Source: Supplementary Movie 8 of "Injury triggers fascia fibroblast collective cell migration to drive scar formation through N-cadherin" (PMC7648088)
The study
The authors film fibroblasts in wounds of living mice and in cultured full-thickness tissue explants ("SCAD" assay), comparing fibroblast lineages and anatomical sites, to ask how their movements relate to scarring.

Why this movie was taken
It is the oral explant part of a comparison between oral mucosa and back-skin. A 2-mm full-thickness cheek biopsy from a newborn Wnt1Cre;R26LSL-H2B-mCherry mouse was cultured with the buccal mucosa facing up. Nuclei of Wnt1-lineage cells (called WPFs, Wnt1-lineage positive fibroblasts) carry mCherry. They were imaged by multiphoton microscopy and tracked automatically in Imaris. The single panel shows computed tracks, not raw fluorescence; each track shows only its last 12 time points. Colour gives time, from purple/blue (start) to red (end), so the overall colour change is not a biological signal. The movie covers 72 to 96 h of culture; z-stacks were taken every 15 min. No treatment is stated. The white scale bar has no printed length.

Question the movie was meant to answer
How do Wnt1-lineage fibroblasts move across the oral explant during this period, in direction, extent and relation to their neighbours?

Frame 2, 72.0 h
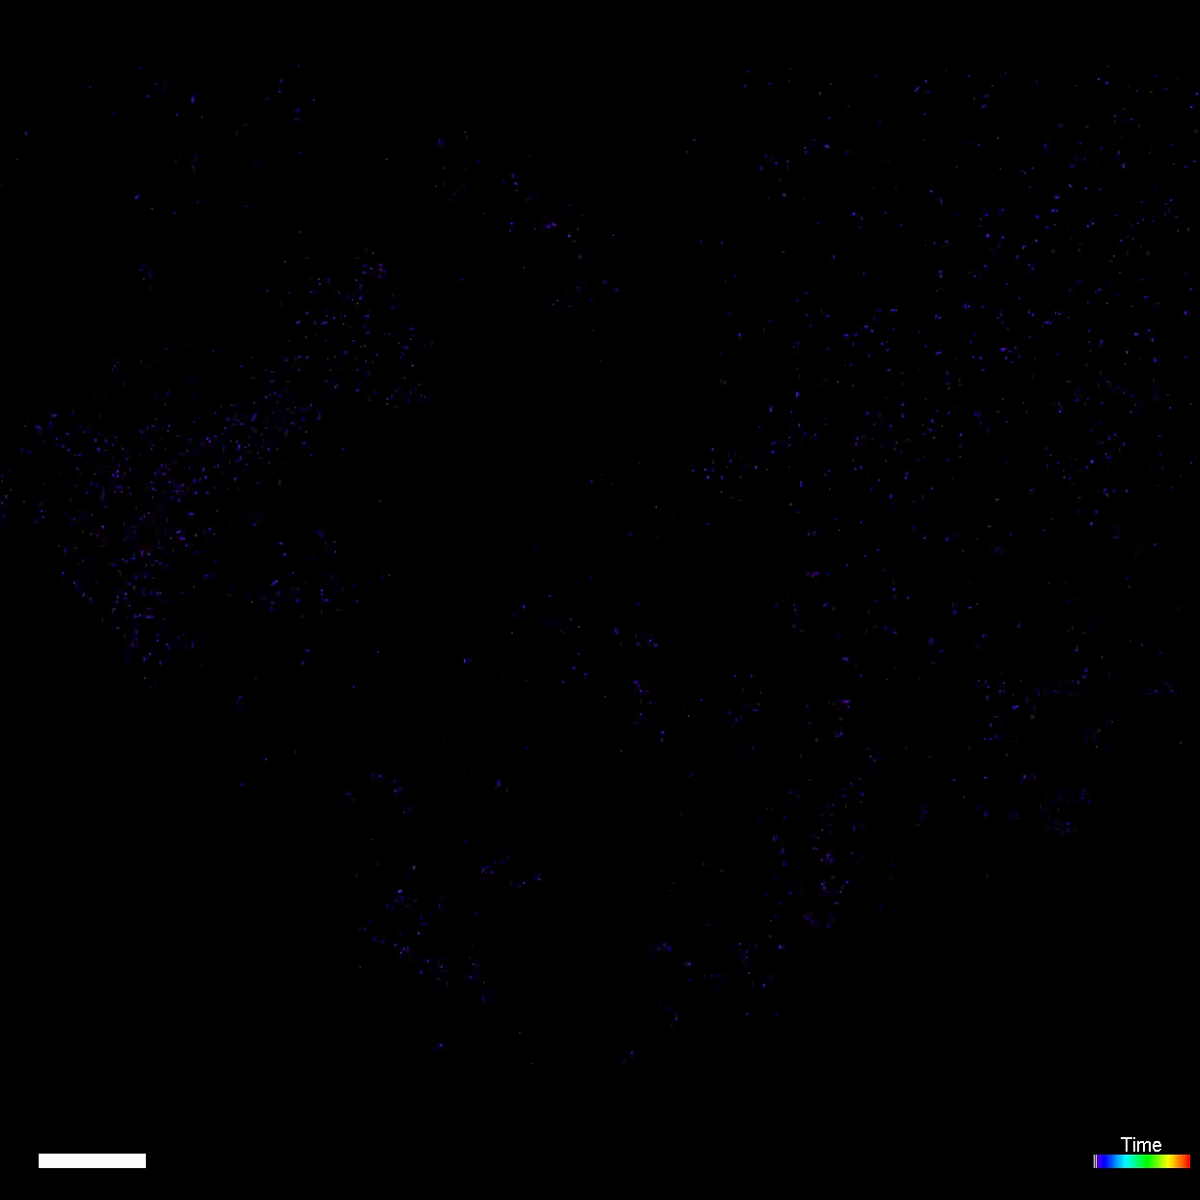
This is living cheek tissue after three days in culture, and its connective tissue is built largely by descendants of the cranial neural crest. Wnt1-Cre marks that lineage, and H2B-mCherry stays on the chromatin and passes to daughter cells, so each tracked point should be one nucleus. Most are expected to be fibroblasts, although neural crest also gives rise to Schwann cells and some perivascular cells. These fibroblasts normally make and remodel the collagen-rich lamina propria beneath the epithelium. In wounds, fibroblasts can crawl individually, or pull on matrix and on each other so that whole groups shift together. Oral mucosa is known to scar less than skin, so the experiment asks whether its fibroblasts stay local, disperse or move collectively.

At 72 h the WPFs are already unevenly distributed. Nuclei crowd into a dense, branched aggregate on one flank, while the opposite side holds a broad, loosely spaced population. Smaller clusters and short bands lie along another edge, with few tracked cells between. This patchiness could reflect original tissue architecture, such as stromal bundles, or gathering during earlier culture; uneven imaging depth could also hide cells. Tracks are only points so far, so neither direction nor speed can be judged.

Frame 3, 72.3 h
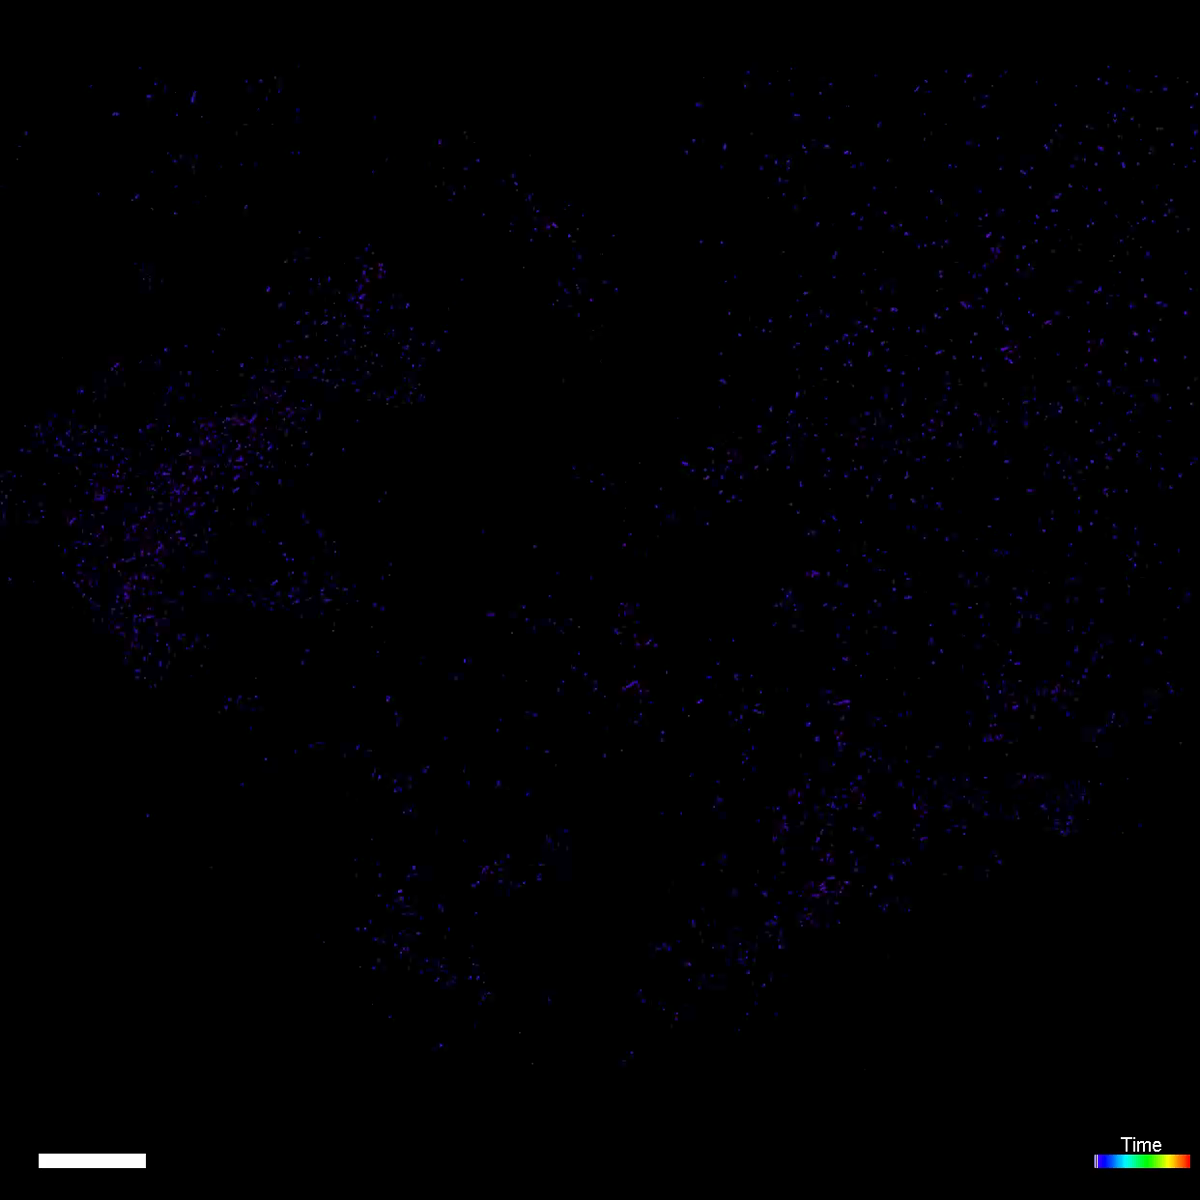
Over this first 15 minutes the WPFs largely hold their places. The dense aggregate keeps its outline, its side arm and its tapered tip, and the clusters along the other edge stay where they were. Many nuclei now carry very short dashes instead of points, but the dashes share no clear direction, even between close neighbours. One step this small could be slow crawling, gentle tugging by the surrounding matrix, or simply error in locating each nucleus, so this interval cannot distinguish individual from collective movement.

More WPFs are now marked, especially within the aggregate and around the edge clusters. Division or immigration could hardly add so many cells so widely in 15 minutes, so most were probably already there and have only now gained a visible track. Some of the sparseness I described between clusters at 72 h was therefore probably incomplete tracking, although the main dense and nearly empty regions persist.

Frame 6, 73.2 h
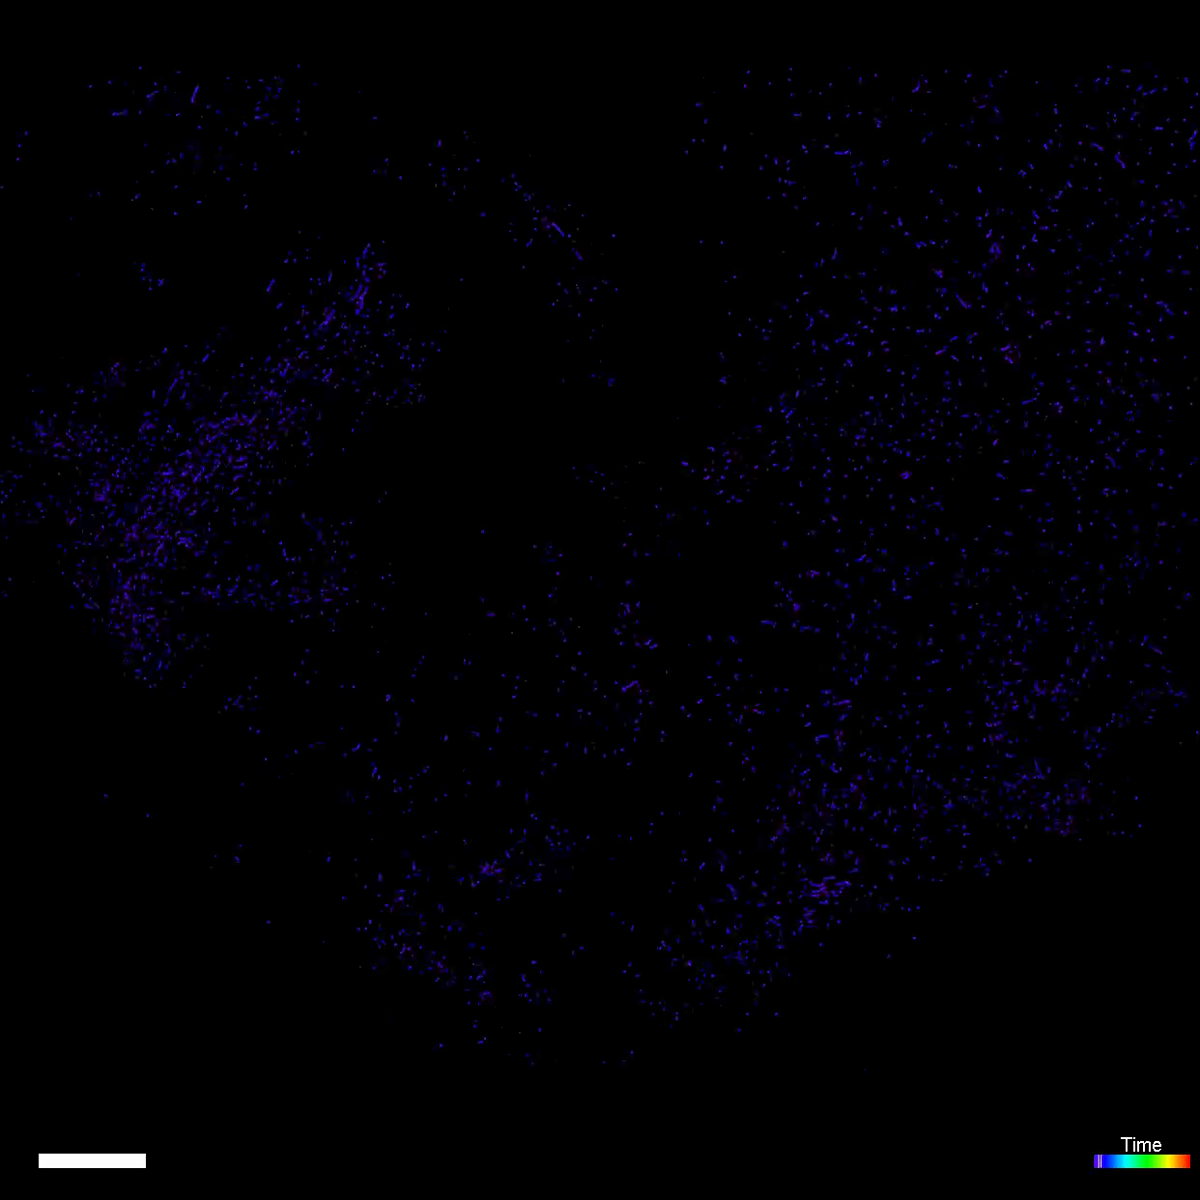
Over the last hour the WPFs have begun to show local coordination, while the population as a whole stays in place. In the upper arm of the dense aggregate, many nuclei now leave short streaks lying roughly along the arm, with close neighbours often parallel. A smaller group in the band along the lower tissue edge also shares an orientation. In the loose population opposite, most tracks remain very short and mixed in direction. The aggregate keeps its outline, so there is no sign yet of dispersal or net gathering.

Parallel streaks among neighbours are harder to explain by nuclear localisation error alone. The cells could be crawling along shared collagen fibres, or being carried together as the matrix deforms under cell traction. Streaks give an axis but not which way cells travel along it, so these remain open. More cells have again gained tracks throughout, mostly within regions already occupied, which still fits incomplete early tracking better than proliferation.

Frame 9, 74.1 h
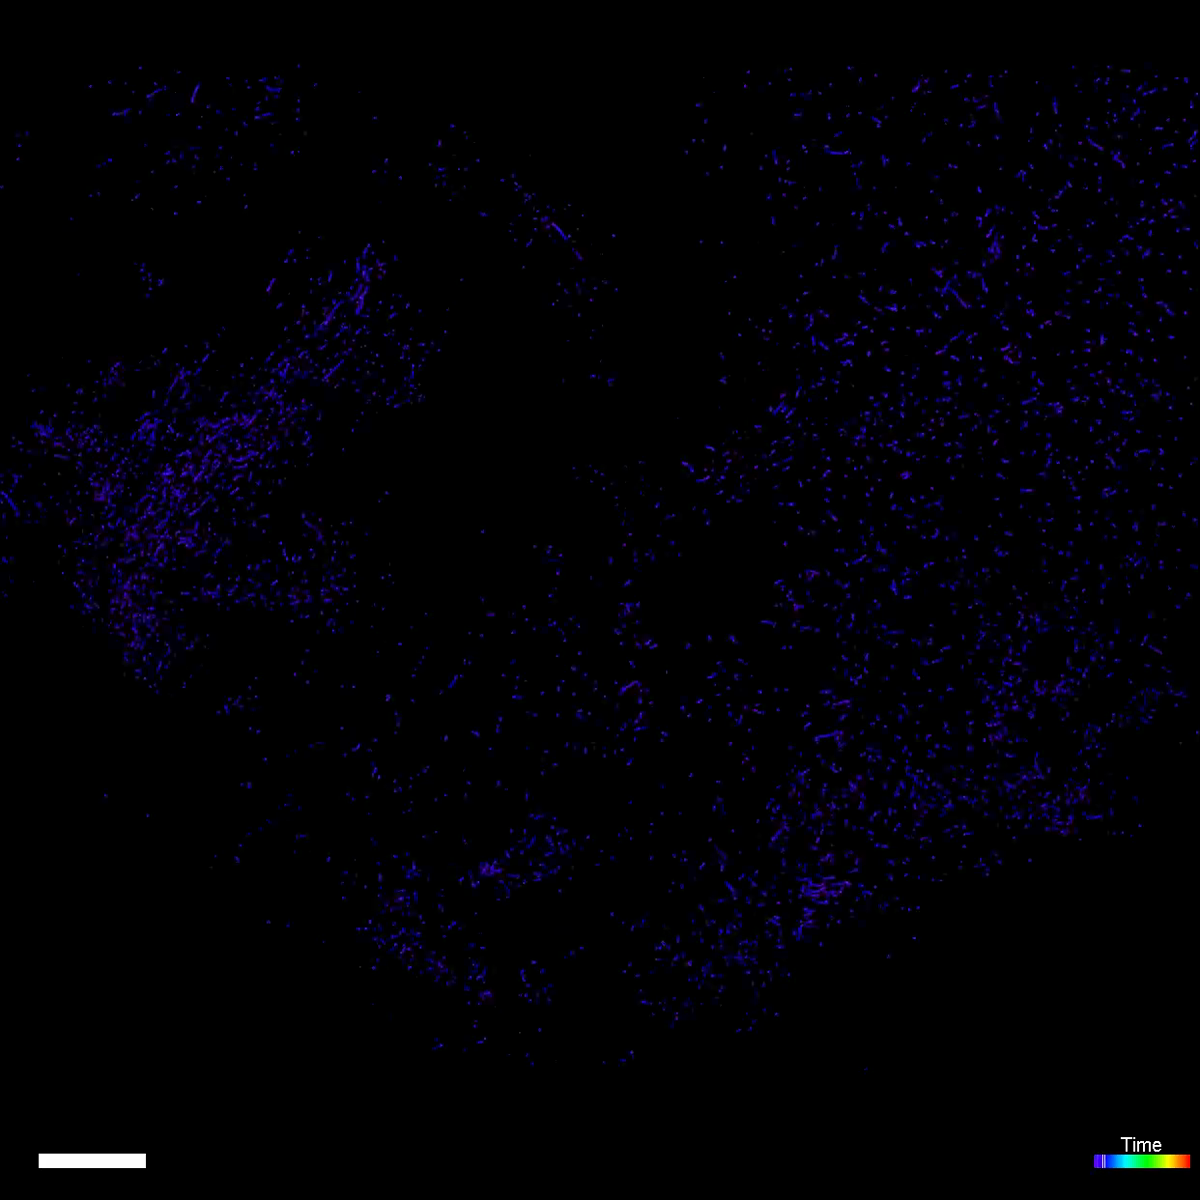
The WPFs are separating into two behaviours: coordinated, persistent movement within the dense aggregate, and mostly confined movement in the loose population. Along the aggregate's upper arm, streaks have lengthened while staying fairly straight and parallel to the arm, so these nuclei are adding steps along one axis rather than jittering in place. The small group at the lower tissue edge also keeps its shared orientation. Across the loose population, most tracks remain short and differ in direction between neighbours, and only scattered cells draw longer paths, probably by crawling individually.

No track has reached its three-hour limit, so longer streaks show accumulated path, not acceleration. Persistence along the arm strengthens the case for real, locally aligned motion. Fibroblasts following shared fibres or matrix being pulled along could both produce it. The aggregate's outline and the sparse central region are essentially unchanged, so this local motion has not yet become tissue-wide gathering or dispersal.

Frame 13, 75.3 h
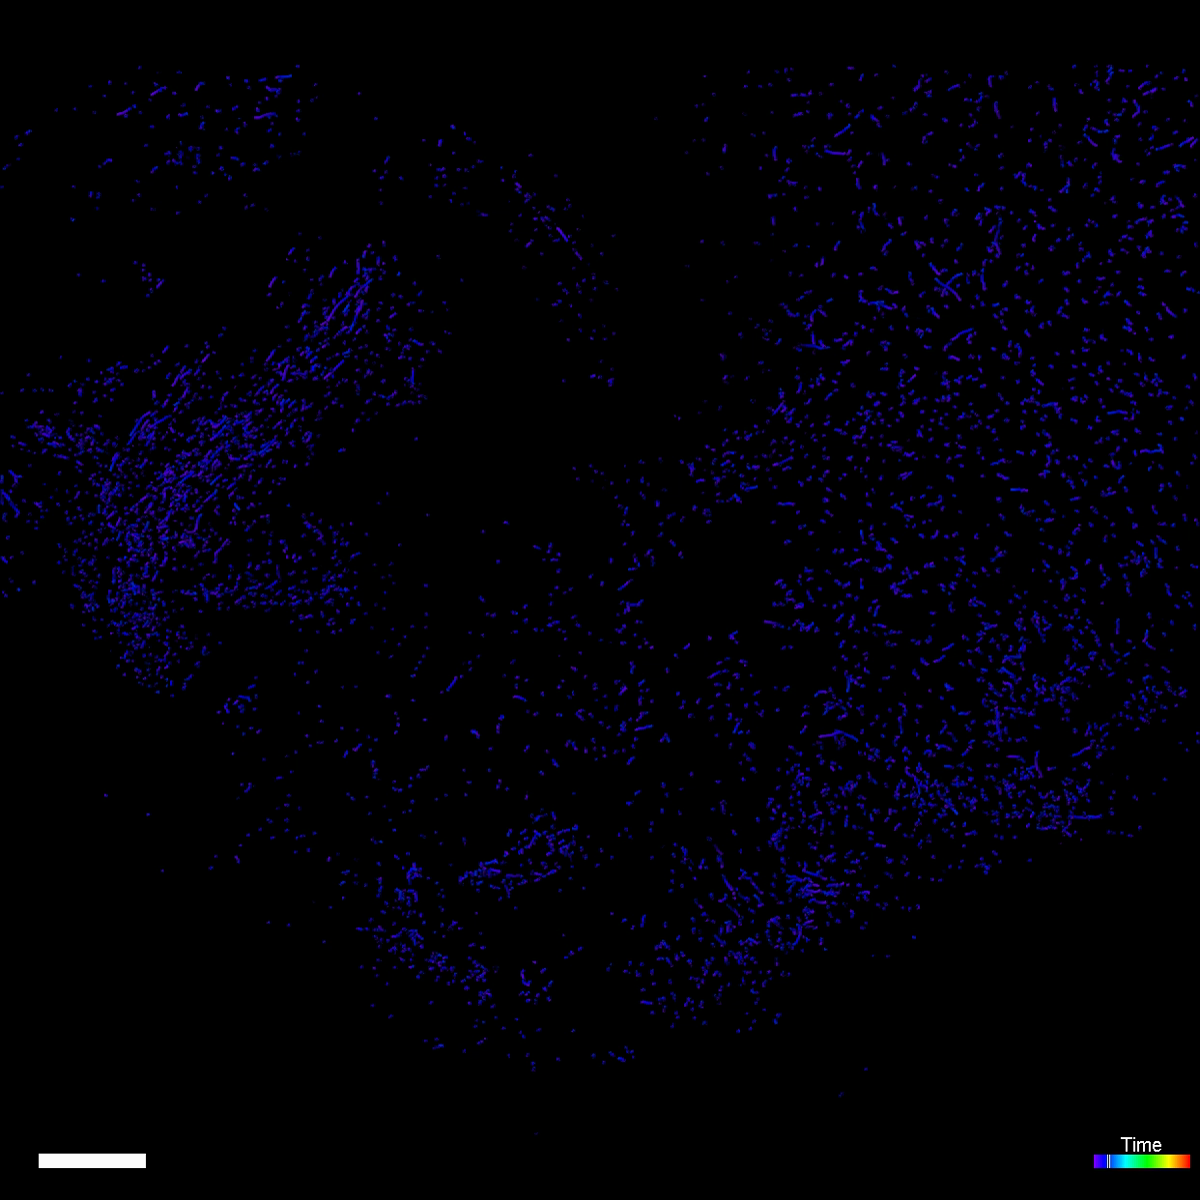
Aligned movement within the dense aggregate now involves more than its upper arm. Roughly parallel streaks continue from the arm into the aggregate's core, while WPFs in the tapered tip and side arm still draw mostly short, mixed tracks. Neighbours in the arm and core therefore share an axis over many cell widths, probably because they follow common collagen bundles or are carried by the same deforming matrix. The aggregate's outline holds, so this is movement within it rather than net migration out.

The oldest tracks have now reached their three-hour limit, so regions can be compared fairly: most WPFs in the loose population have moved little and in differing directions, with only scattered longer paths. The sharper, denser tracks at the end are a display refresh, not a burst of motility. The small lower-edge group keeps its shared orientation: its tracks still lie parallel, with their newer ends on the side nearer the aggregate, so these few neighbours have moved together along the tissue edge for about three hours.

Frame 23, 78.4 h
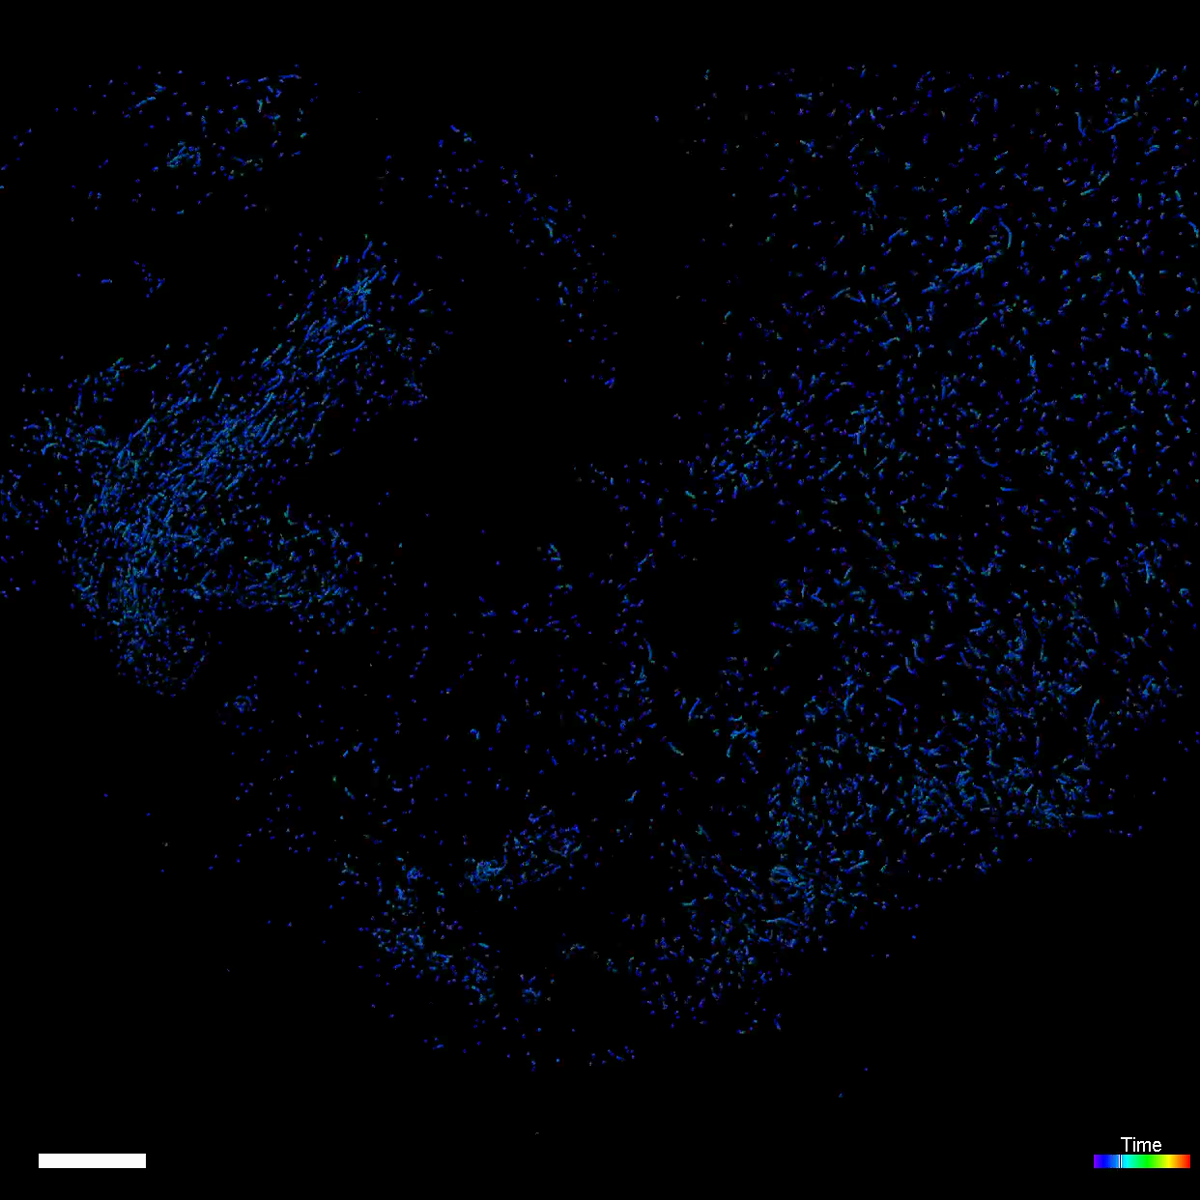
The WPFs in the dense aggregate keep moving along a common axis: almost all of the three-hour track window has been renewed since 75.3 h, yet the arm and core again show parallel streaks, now forming a more continuous band that bends toward the tapered tip. Travel direction begins to show. In the arm, most growing tracks extend toward its upper end, whereas in the core cells extend both ways along the axis. Alignment lasting this long points to a stable guide, probably oriented collagen or sustained tension in the matrix, rather than a passing tug. WPFs in the tip and side arm still make mostly short, mixed movements.

In the loose population, scattered cells trace longer, often curved paths while close neighbours barely move, which fits individual crawling; a slow drift shared by the whole region could still hide within tracks this short. The lower-edge group has now lost its common orientation, so its alignment was transient. The aggregate's outline and the sparse centre persist, so three more hours of motility have produced no obvious tissue-wide gathering.

